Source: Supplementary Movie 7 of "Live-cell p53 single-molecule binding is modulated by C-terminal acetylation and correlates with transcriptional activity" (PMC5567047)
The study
The authors label a sparse subset of HaloTag-p53 molecules with a fluorescent dye, track them one by one in live human cells, and ask how p53 interacts with chromatin with and without DNA damage, and how this relates to transcription of target genes.

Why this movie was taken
It is one of a set of four comparing wild-type p53 and a mutant, p53mSB, previously reported to be incapable of site-specific DNA binding, each without irradiation and 2 h after it. Here a p53-null H1299 human lung carcinoma cell stably expressing HaloTag-p53mSB is filmed 2 h after 10 Gy gamma irradiation. Single channel, grey: HaloTag-TMR dye, excited at 561 nm with inclined illumination and brief flashes (5 ms per image in the methods). 25 frames per second, shown in real time; 300 frames, printed clock 0.00 to 11.96 s. One panel. The cyan outline is not explained in the caption; the paper tracks molecules in the nucleus. No scale bar.

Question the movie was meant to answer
How do individual molecules of this mutant move, and for how long do any stay in place, in an irradiated cell?

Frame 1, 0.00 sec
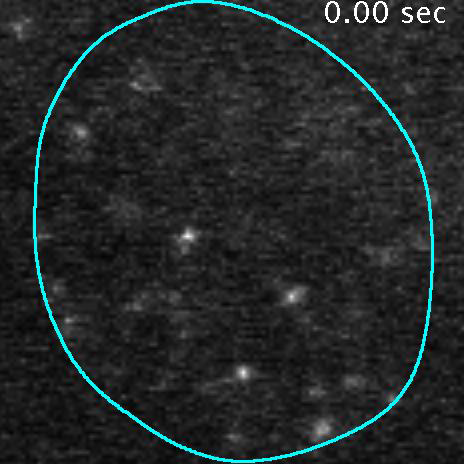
P53 works as a tetramer that searches the nucleus by diffusing, touching chromatin through nonspecific contacts and, when its core domain recognises a response element, binding there and helping to activate the target gene. In other cells, ionising radiation triggers ATM and Chk2 signalling that frees p53 from MDM2, so about 2 h after a dose like this one p53 is typically abundant and heavily modified. Here the p53mSB mutant is reported to lack site-specific binding, and H1299 cells make no p53 of their own, so mutant molecules have no wild-type partners to carry them onto target sites. Any pauses should therefore reflect nonspecific DNA contacts, protein partners or confinement.

At this instant the labelled p53mSB is scattered through what is presumably the outlined nucleus. A few molecules give compact, bright spots, while others are dim, spread smudges, probably out of focus or moving during the flash. Each spot is probably a tetramer or monomer carrying one dye, and unlabelled p53mSB is invisible, so the spot count says nothing about p53 level. One faint spot lies outside the outline. A sharp spot in one brief flash could be bound or merely slow; only its persistence over the next frames can tell.

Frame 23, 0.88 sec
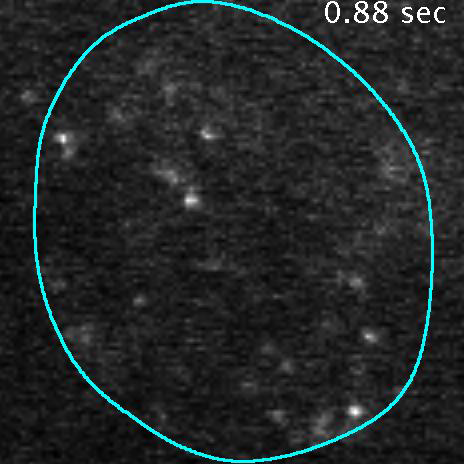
Most p53mSB molecules are exploring the nucleus by fast diffusion, with little sign of stable attachment: two of the bright spots seen at the start are blurred or displaced by 0.16 s and cannot be followed to 0.88 s. The bright spots now deep in the nucleus are new arrivals.

A minority stay. At the lower rim, a p53mSB signal lies within about 2% of the nucleus's width in every image from 0.00 to 0.88 s, and a dimmer signal in the lower interior also keeps its place throughout, flickering. Serial visitors could hardly fill every image, so each is probably a retained molecule. A brighter interior molecule lingers more briefly: it stays within about 3% from 0.00 to 0.44 s, dims, and is gone by 0.60 s, through release, movement out of focus or bleaching. Such holds could reflect nonspecific DNA contacts, perhaps through p53's basic C-terminal tail, which binds DNA nonspecifically in other work (PMC7037437), or partner binding or local crowding.

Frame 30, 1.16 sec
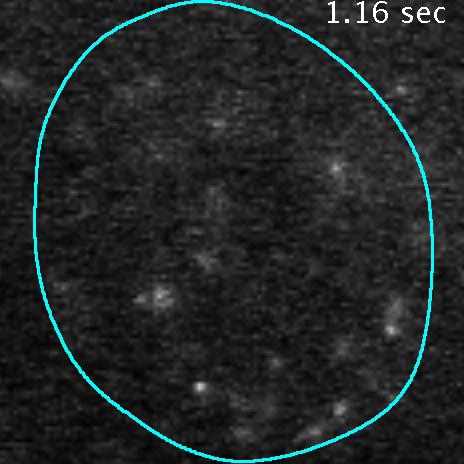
Several p53mSB molecules now show slow or confined motion rather than simple fast diffusion. At the nuclear edge, a bright spot first shifts along the rim, then hovers there through 1.16 s, dimming after 1.04 s. A neighbour jitters toward the edge, covering roughly 6% of the nucleus's width over the interval. If each is a single molecule, which the frame-to-frame closeness favours, this mutant can be slowed without being fixed in place. That fits repeated brief nonspecific DNA contacts, or crowding near the periphery, better than a steady anchor.

Real retention is firmer at the two places already held at the start. The lower rim site keeps its signal beside the hovering molecule, and the dim lower interior molecule also keeps its place, though it flickers; each has now lasted about 1.2 s. In the upper interior, another dim spot stays within about 3% from 0.92 to 1.16 s. Holds this long do not prove target recognition: in other cells, p53 stays average about 0.3 s for transient or slow molecules and 3.5 s at targets (PMC7037437). Elsewhere exploration stays fast: the bright interior molecule seen at 0.88 s has left its place one image later.

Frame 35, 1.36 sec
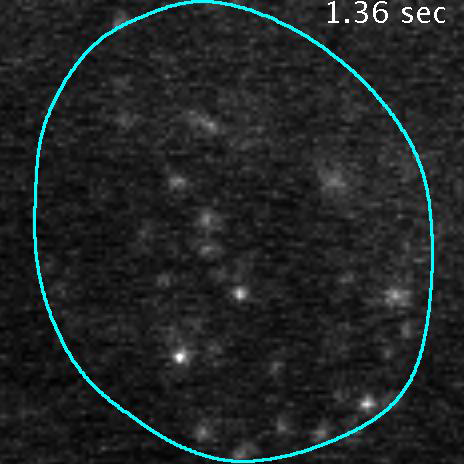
P53mSB keeps switching between free search and holds, and a hold of about 1.2 s probably ends here. The dim lower interior molecule, in place since 0.00 s, brightens at 1.20 s and is missing from the next image onward; release, bleaching or loss of focus would look alike. Lower down, another molecule stays almost fixed from 1.16 to 1.24 s, then moves by roughly 3 to 7% of the nucleus's width per image through 1.36 s. If this is one molecule, it let go of a weak contact and resumed diffusing; a passing replacement is also possible.

Near the lower rim, a spot holds until 1.28 s and fades at 1.32 s. The bright spot farther along the rim at 1.36 s may be that molecule or another. The dim signal beside it keeps the place it has held since the start, so it is the steadiest here, at about 1.4 s. In the upper outer nucleus, a blurred spot wanders within about 5%, suggesting confinement without an anchor.

Elsewhere, a bright interior molecule at 1.20 s is gone one image later, and a sharp one at 1.36 s has no clear predecessor. The holds of 0.1 to 0.2 s fit nonspecific contacts; the rim hold needs something more lasting.

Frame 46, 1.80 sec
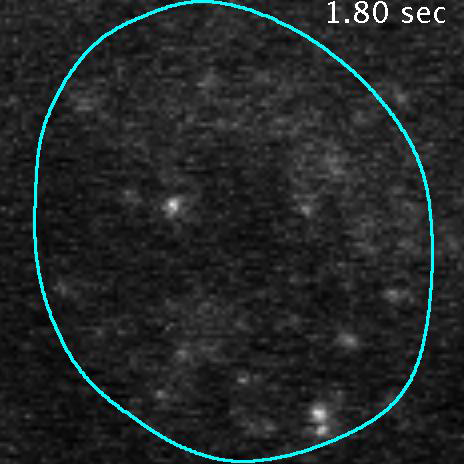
The lower rim gives p53mSB its most persistent retention. One spot holds almost the same place from 1.36 to 1.80 s, continuing the signal present there since 0.00 s, so the hold reaches about 1.8 s. A brighter molecule appears beside it, shifts along the rim, and the two signals nearly merge around 1.60 s before separating again. One retained molecule with mobile visitors explains this best, though the two could have exchanged while they overlapped. A tether through a protein partner, repeated nonspecific DNA contacts or local crowding would all fit.

In the upper interior, a bright molecule moves only about 2% of the nucleus's width between 1.60 and 1.64 s, is missing at 1.72 s, and a bright spot is close by at 1.80 s. Movement out of focus and back, dye blinking or a new arrival could explain that gap. The lower interior molecule that had begun moving drifts on, blurs and is lost by 1.60 s, consistent with continued search.

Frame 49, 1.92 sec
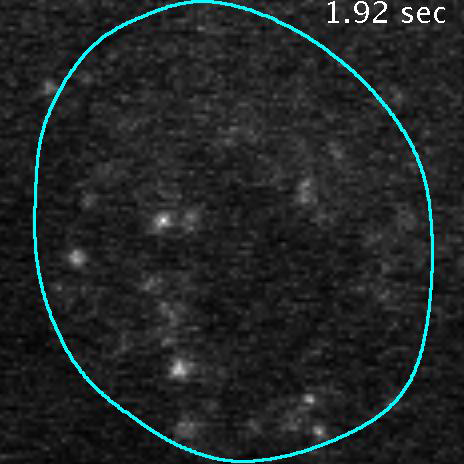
The lower rim now looks more like a single retained p53mSB with a mobile neighbour, because the two signals part company. The dim spot stays within about 1% of the nucleus's width through 1.92 s, extending its hold to about 1.9 s, although it is faint at times and exchange remains possible. The brighter molecule stays put until 1.84 s, then moves inward by nearly 3% per image. One local environment thus seems to hold one molecule while another moves, which fits individual weak contacts better than crowding alone, though it does not identify the partner.

The upper interior molecule creeps steadily by about 2 to 3% per image, probably slowed by repeated brief contacts. In the lower interior, a spot is sharpest at 1.88 s but lies 5 to 8% from its likely positions one image before and after. If that is one molecule, it was well focused and still searching, so sharpness alone is no evidence of binding.

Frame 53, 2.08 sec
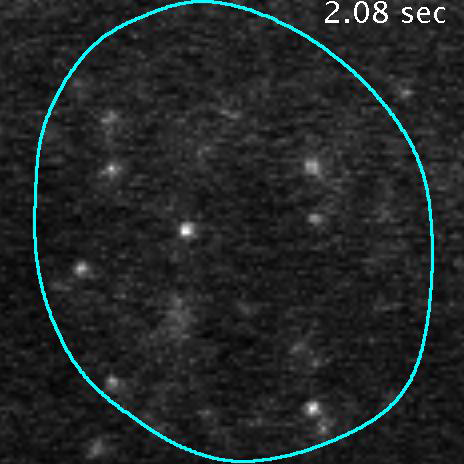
P53mSB beside the lower rim site does not escape yet: the brighter molecule stops moving inward and stays within about 3% of the nucleus's width from 1.92 to 2.08 s, dimming at 2.04 s. Its dim neighbour, barely visible in some images, still marks the same place, so its hold reaches about 2.1 s. My argument against local crowding is therefore weaker, as both molecules could be confined in one patch.

In the upper interior, a spot stays within about 1% from 1.96 to 2.08 s, though streaked or blurred before sharpening. The creeping molecule may have paused here, or its faint neighbour was already present. Near the nuclear edge, another molecule jitters by up to 6% per image without escaping, suggesting repeated weak contacts or confinement.

On the opposite side, one elongated signal gives way to two that drift apart, probably molecules passing close; this does not show a tetramer splitting. The lower interior molecule blurs away after 1.96 s, consistent with continued search.

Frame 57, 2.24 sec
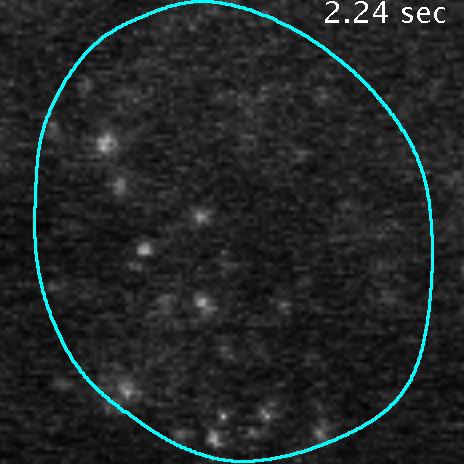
The two p53mSB molecules near the lower rim now part, while the site keeps its dim occupant. The brighter one has left its place by 2.12 s. A sharp spot about 14% of the nucleus's width deeper may be that molecule escaping or an unrelated one. The dim signal stays within about 2% through 2.24 s, flickering, so its hold reaches about 2.2 s. This again favours a contact specific to one molecule, such as a protein partner or repeated nonspecific DNA binding, over shared confinement.

The bright central molecule moves about 2% of the nucleus's width, then 4%, as it loosens into faster motion. At 2.20 s a blurred spot lies near it and a sharper one about 9% away, so its identity is lost. In the upper interior, one molecule stays within about 1.5% from 2.16 to 2.24 s, while its neighbour jitters 2 to 3% per image, consistent with brief contacts slowing the search.

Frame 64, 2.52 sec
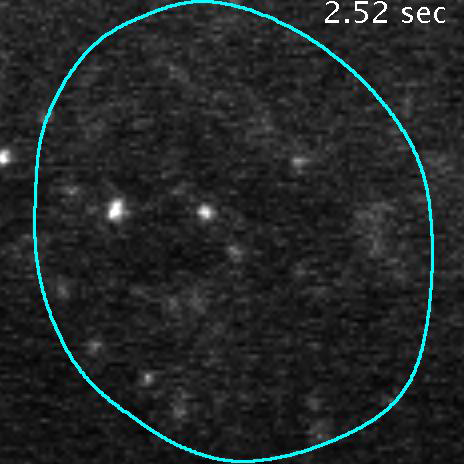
Two p53mSB molecules in the upper interior come together while continuing to search. The signals lie about 6% of the nucleus's width apart at 2.48 s, then overlap as one bright, elongated spot at 2.52 s. Independent paths crossing in projection can explain this, so it is not evidence of tetramer assembly. One is probably the molecule that moved nearly 7% between 2.28 and 2.32 s, then slowed; the other's origin is unclear.

Nearby, a sharp molecule stays within about 1% from 2.32 to 2.44 s, dims and is gone by 2.52 s, through release, bleaching or loss of focus. A more central signal stays within about 3% throughout, alternately blurred and sharp, consistent with repeated weak DNA contacts.

Two steadier holds continue. The lower rim signal, blurred by 2.52 s, stays within about 2% and has lasted about 2.5 s. In the lower interior, a dim molecule has kept almost the same place since about 2.1 s, close enough from image to image that one retained molecule is likely.

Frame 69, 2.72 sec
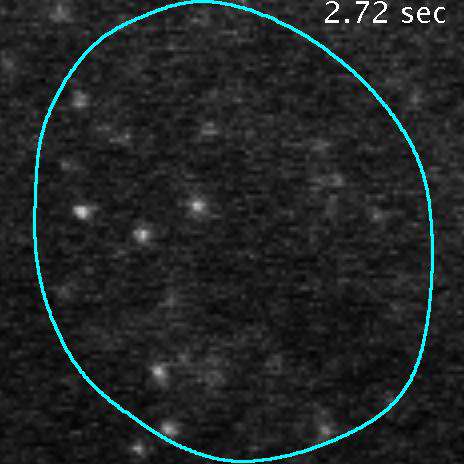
The two p53mSB molecules that met in the upper interior do not stay together, which supports a chance crossing in projection. By 2.56 s the merged spot has become one bright signal. The likely main molecule jumps about 5% of the nucleus's width between 2.60 and 2.64 s while blurring, and continues inward. The second bright spot at 2.72 s may be the former companion or a newcomer.

Retention continues elsewhere. The bright central signal stays within about 3% throughout, blurring from 2.60 to 2.68 s and then sharpening, so small excursions around weak DNA contacts or local confinement fit better than a fixed anchor. A bright lower interior molecule drifts about 4%, also slowed rather than held, while a dimmer one toward the side stays within about 1 to 2%. At the lower rim, the long-lived signal stays within about 3%. Its hold now reaches 2.7 s, long enough to make a partner or tether plausible.

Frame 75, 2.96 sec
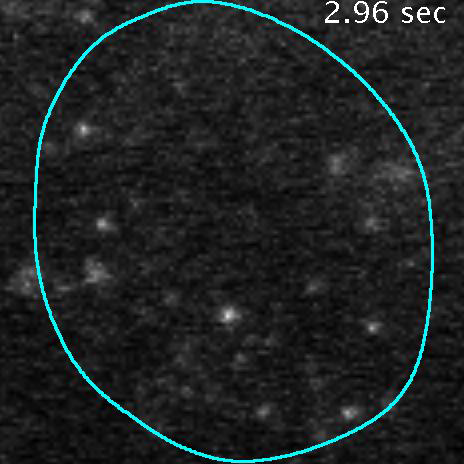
The bright p53mSB nearest one side of the nucleus is slowed but not anchored. It moves under 2% of the nucleus's width per image until 2.84 s, then about 2 to 4%, and dims at 2.96 s. If this is one molecule, weak contacts were probably loosening back into search.

The central molecule's hold of about half a second probably ends: its signal blurs at 2.76 s, shifts by about 6%, drifts further and is lost by 2.88 s. The bright spot between these two only fades in place before disappearing by 2.80 s, so bleaching or loss of focus fits as well as release.

The steadier molecules stay. At the lower rim, a faint, flickering signal remains within about 3%, a hold of 3.0 s, and a brighter neighbour appears about 7% away at 2.92 s and remains at 2.96 s. The dim lower interior molecule also keeps its place, and from 2.80 s another dim signal settles in the upper outer nucleus and stays within about 2%. These dim, still signals are easy to miss beside the bright moving ones, yet they are the better candidates for attachment.

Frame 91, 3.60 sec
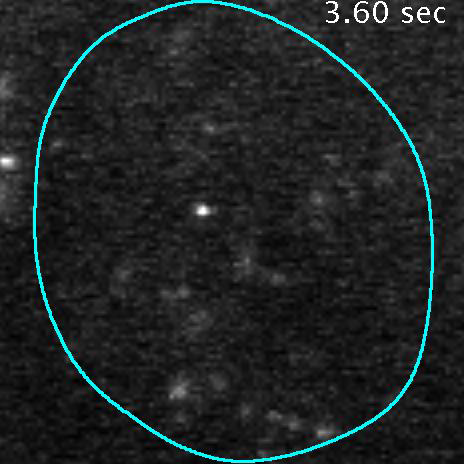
Most p53mSB turns over here, as expected if most molecules are only searching. The sharp spots seen across the nucleus between 2.96 and 3.16 s have blurred away or left by 3.28 s. This points to fast diffusion and movement out of focus, with some bleaching possible.

A few molecules stay through the turnover. The lower rim signal is lost for only two images, at 3.16 and 3.20 s, then returns to the same place and brightens through 3.60 s. Dye blinking or a brief loss of focus explains so short a gap most simply, so its hold may reach 3.6 s; a quick replacement is possible. The dim lower interior molecule has held for about 1.5 s and the one in the upper outer nucleus for about 0.8 s. Protein tethers or chains of weak DNA contacts would fit.

The bright central molecule appears faintly by 3.20 s, then brightens while staying within about 4% of the nucleus's width, settling into focus on weak contacts or replaced. Two nearby molecules are looser.

A sharp spot outside the outline at 3.60 s, probably cytoplasmic, again shows that sharpness alone does not mean DNA binding.

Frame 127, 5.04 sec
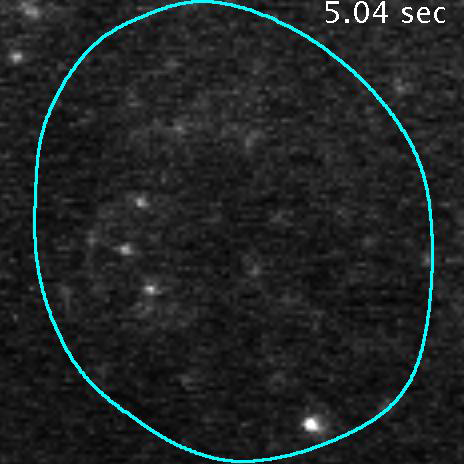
Most p53mSB is still searching freely, but several molecules stay for seconds, and one long hold ends. The dim lower interior molecule, steady within about 1% of the nucleus's width since about 2.1 s, disappears between 4.68 and 4.72 s without drifting first. So abrupt a loss fits dye bleaching or sudden release better than slow movement out of focus. Beside it, a brighter molecule arrives at 3.88 s and wanders within about 4% until 5.04 s, never settling as firmly; both are near each other but differently held.

The lower rim shows a signal in every image, though it is dim between about 4.2 and 4.5 s and again near 4.9 s. The bright molecule there at 5.04 s lies slightly deeper, so it is probably a newcomer. In the upper outer nucleus, the dim signal keeps its place until about 4.5 s, fades, and is back from 4.76 s, which one blinking dye or a second visitor would explain.

The bright central molecule has left its place by 3.80 s, limiting that hold to about 0.6 s. A bright spot touches the outline at 4.08 s, but no track shows nuclear entry.

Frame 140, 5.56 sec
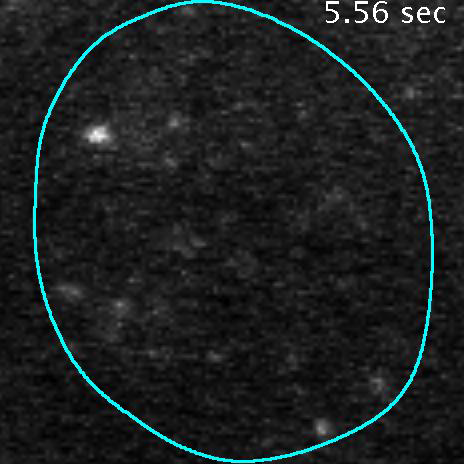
P53mSB remains mostly in free search, with retention limited to a few sites. The sharpest of these is new: a dim molecule in the upper interior holds within about 1 to 2% of the nucleus's width from 5.36 to 5.56 s. That is long enough for a weak DNA or partner contact, without requiring target recognition.

Of the three sharp spots at 5.04 s, only the lowest persists. It is the molecule that had wandered in that small region since 3.88 s, and it is lost by 5.28 s, after about 1.4 s, through release, bleaching or loss of focus.

At the lower rim, the bright molecule, if followed correctly, slides about 6% along the edge by 5.28 s and is then lost. The dim signal beside it stays within about 2% in every image, as it has since the start of the movie apart from two images near 3.2 s, which fits one held molecule beside a mobile one.

A brighter upper molecule barely moves, acquires a neighbour at 5.48 s, then gives way to a broad bright spot nearly 5% away. Overlap in projection could produce this, so it is not evidence of tetramer assembly.

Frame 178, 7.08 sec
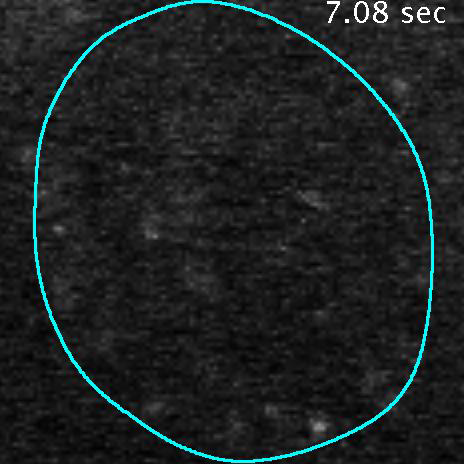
Most p53mSB turns over again, so search still dominates. The brightest upper molecule has left its place by 5.80 s. The interior holds few clear spots at 6.32 s, several sharp newcomers at 6.56 s, and few again at 7.08 s. The dim upper molecule keeps its place from 5.36 s until just after 5.80 s, a hold of nearly half a second.

The exception is the lower rim, where a signal lies within about 2% of the nucleus's width in every image from 5.56 to 7.08 s, while brighter neighbours come and go. With its earlier record this site has been occupied for 7.1 s with one gap of two images. That is long for a nonspecific contact and fits a tether better, though brightness changes leave exchange or a second label possible. A much dimmer signal also recurs at the edge on the opposite side, as it has through most of the movie so far.

Just outside the outline, on the upper side, another signal stays near one place throughout, wandering by about 4%. If the outline marks the nucleus, something cytoplasmic can retain p53mSB too, so persistence alone does not prove DNA binding.

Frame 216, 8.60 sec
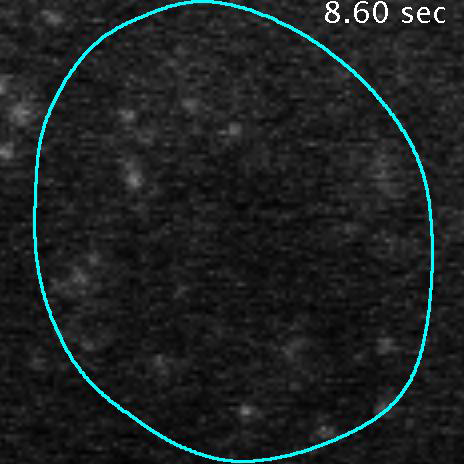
P53mSB keeps searching through most of the nucleus, but two places retain it. At the lower rim a signal lies within about 2% of the nucleus's width in every image from 7.08 to 8.60 s, bright at first and usually dimmer later. The site has now been occupied for 8.6 s with one two-image gap, far beyond one weak nonspecific contact, so a tether through a partner, a patch that recaptures molecules, or exchange between molecules would fit. The dimming could be loss of focus or a replacement.

In the upper interior, a dim signal settles at about 7.6 s and stays within about 4% through 8.60 s, moving slowly rather than fixed. Loose tethering, or attachment to a piece of chromatin that itself moves, could produce this.

Elsewhere turnover is fast. Two bright interior molecules at 7.32 s have left their places by 7.60 s, when a bright, bent streak appears in the upper interior, probably two molecules overlapping in projection or one moving during the flash. Blurred patches near the edges suggest molecules out of focus or moving fast.

The recurring signal outside the outline is lost after 7.40 s, while very bright spots elsewhere outside appear at 7.60 and 8.08 s.

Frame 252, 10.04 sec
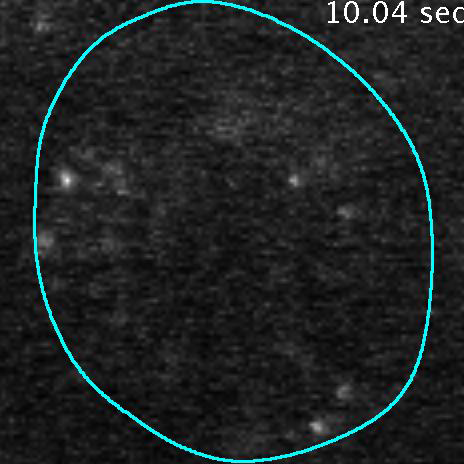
P53mSB search still dominates, but the lower rim looks more than ever like a place that keeps hold of a molecule. A signal lies within about 2% of the nucleus's width in almost every image from 8.60 to 10.04 s, so the site has been occupied for about 10 s. It is faintest near 9.0 s, grows about fivefold by 9.6 s, then drops again at about 9.9 s while staying in place. Movement into focus could do this, but so could a second labelled molecule joining the same spot, so one molecule throughout is not proven. A partner tether or a recapturing patch suits it better than one weak DNA contact.

In the upper interior the dim signal also persists, drifting within about 4% and spreading into haze in some images, so its loose hold reaches about 2.4 s. Toward the side of the nucleus, successive bright spots lie 5 to 9% apart from 8.84 to 9.56 s and vanish by 9.80 s, so any single molecule there was wandering. The bright spot near that edge at 10.04 s is a newcomer. Bright spots outside the outline also change place between views.

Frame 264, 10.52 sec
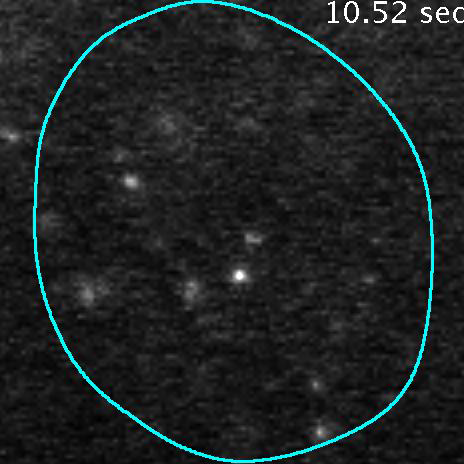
The lower rim site keeps its p53mSB signal within about 2% of the nucleus's width in every image, bringing its occupation to 10.5 s. Serial visitors could hardly leave so few gaps, but replacement or a second label remains possible. A partner tether or recapturing patch fits best; a neighbour slightly deeper moves more, so retention there is not uniform.

Toward one side, two bright molecules approach from about 11% to 7% apart between 10.12 and 10.28 s, then both are lost at 10.32 s. They probably resumed fast search or left focus; there is no sign of assembly. A spot returns to the same neighbourhood at 10.40, 10.48 and 10.52 s, with empty images between, so one of them may be moving in and out of focus.

A dim central signal stays within about 2 to 3% from 10.20 to 10.52 s, suggesting a brief weak contact. The brightest spot below it is sharp but mobile: its likely positions shift by about 3% per image from 10.44 s, so a well-focused molecule need not be bound. In the upper interior the loosely held signal fades after about 10.4 s.

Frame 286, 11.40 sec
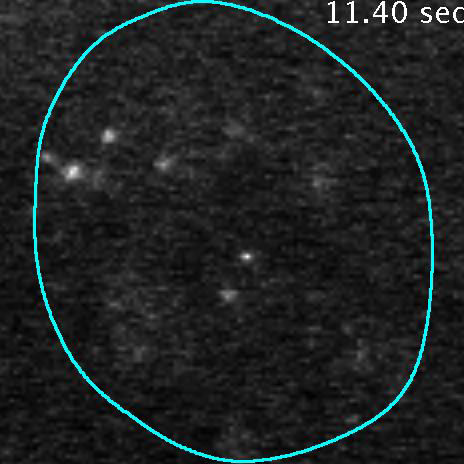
The longest p53mSB hold in this movie ends here. The lower rim signal stays within about 1% of the nucleus's width through 10.88 s, dimming over its last two images, and at 10.92 s its place is empty; only a faint spot about 5% deeper is seen just afterwards. No clear signal returns by 11.40 s. A partner tether may have released, or the dye may have bleached; a slow drift out of focus would be less abrupt. The site was occupied from 0.00 s, so 10.9 s with one gap of two images, though one molecule throughout is not proven. Staying empty now argues against a patch that constantly recaptures molecules.

The bright central molecule was sharp but not held: its likely positions shift about 4%, then 7%, before it is lost by 10.96 s. My suggested weak contact for its dim neighbour looks short, as that signal has shifted about 3% by 10.68 s and then cannot be followed.

In the upper interior, a dim signal is back at its earlier place from about 11.0 s and stays through 11.40 s, while brighter spots nearby lie 3 to 9% apart, consistent with wandering search or turnover. The sharp central spot at 11.40 s might continue a signal seen from 11.12 s, loosely confined within about 4%.

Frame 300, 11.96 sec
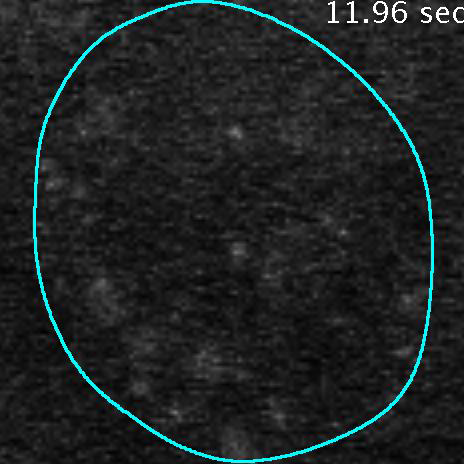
P53mSB ends the movie mostly in free search, with one dim molecule held. In the upper interior a signal stays within about 2% of the nucleus's width from 11.40 to 11.96 s, and it has been there since about 11.0 s. That would suit a partner or repeated nonspecific DNA contacts, and the same small region kept a looser signal earlier, so something there may retain p53mSB more than once. The central molecule is looser, wandering about 6% overall, consistent with slowed or confined motion.

Near the edge, a bright signal shifts back and forth along the rim by about 4%, peaks at 11.76 s and is only faint at 11.88 s, so it was probably confined, then left focus or bleached. A lower interior molecule jitters by up to about 5% per image from 11.48 to 11.68 s and is then lost, slowed or loosely confined rather than held.

The lower rim site stays empty. A spot well away from it along the lower edge lasts only from 11.80 to 11.96 s and shifts by about 3%, so sustained retention there has not resumed. Overall, most visits are brief, and the rare long holds show retention without proving target recognition.

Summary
P53 searches the nucleus by diffusing and making brief chromatin contacts; recognising a response element normally adds longer binding. The p53mSB mutant is reported to lack that recognition, and H1299 cells supply no wild-type partners, so this movie probably shows search plus whatever other interactions remain.

Search dominates throughout. Bright molecules blur or leave within a few images, and most of the visible set turns over by 3.28 s and again between 5.56 and 7.08 s. Some pause for about 0.1 to 0.6 s, such as one interior molecule from 0.00 to 0.44 s. Others creep or jitter, probably slowed by repeated weak contacts.

A few stay for seconds. One site at the lower rim shows a signal in almost every image from 0.00 to 10.88 s, with a gap of two images near 3.2 s and a brief dip near 8.6 s, then is empty from 10.92 s. Dimmer molecules hold in the lower interior (0.00 to 1.20 s, then another from about 2.1 to 4.68 s), in the upper outer nucleus (2.80 to about 4.5 s) and, more loosely, in the upper interior (about 7.6 to 10.4 s, and again from 11.0 s). Bright spots per image fall from about 7 at the start to 2 or 3 near 9 s and partly recover at the end, so bleaching is offset by molecules newly coming into view.

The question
Largely answered for this cell. Most p53mSB molecules move fast: away from the lower rim, only about a third of the bright spots keep a signal in place for two further images, and about a sixth for four. A minority hold for tenths of a second, a handful for 1 to 3 s, and one site is occupied for 10.9 s, though not provably by one molecule. In other cells p53 has shown stays of about 0.3 s for transient or slow molecules and 3.5 s at targets (PMC7037437), so some holds here are as long as target binding, in a mutant reported not to bind targets. Persistence does not identify what holds a molecule, and bleaching and focus loss prevent true residence times. The companion film of an unirradiated p53mSB cell also contains a hold of 8.7 s near the nuclear edge and another of at least 4.8 s, so such holds do not require irradiation. Single cells cannot show an effect of damage or of the mutation.

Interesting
First, the lower rim site is retained far longer than anything else bright, grows about fivefold between 9.0 and 9.6 s, and is lost abruptly. TMR blinks, with an average on-time under 1 s in some live-cell work (PMC11301680), so 10.9 s with so few gaps suggests either gentle light or more than one labelled molecule, perhaps a small cluster or aggregate. I am sure the signal persists, but unsure what it is. Changing the flash interval to separate bleaching from release, step analysis of brightness, and co-imaging damage or lamina markers would test it.

Second, some molecules seem slowed without being fixed, such as the rim molecule near 1.0 s and the upper interior signal from 7.6 s. Repeated C-terminal contacts, crowding or moving chromatin could do this. Confidence is moderate for the motion and low for the cause. Deleting or neutralising the C-terminal tail and comparing track diffusion would help.

Third, labelled spots also appear outside the outline, one staying near the same place from about 5.6 to 7.4 s. Cytoplasmic p53mSB might bind an organelle, or this could be free dye or debris. Confidence is low. A nuclear marker, mitochondrial marker and cells without HaloTag would distinguish these.

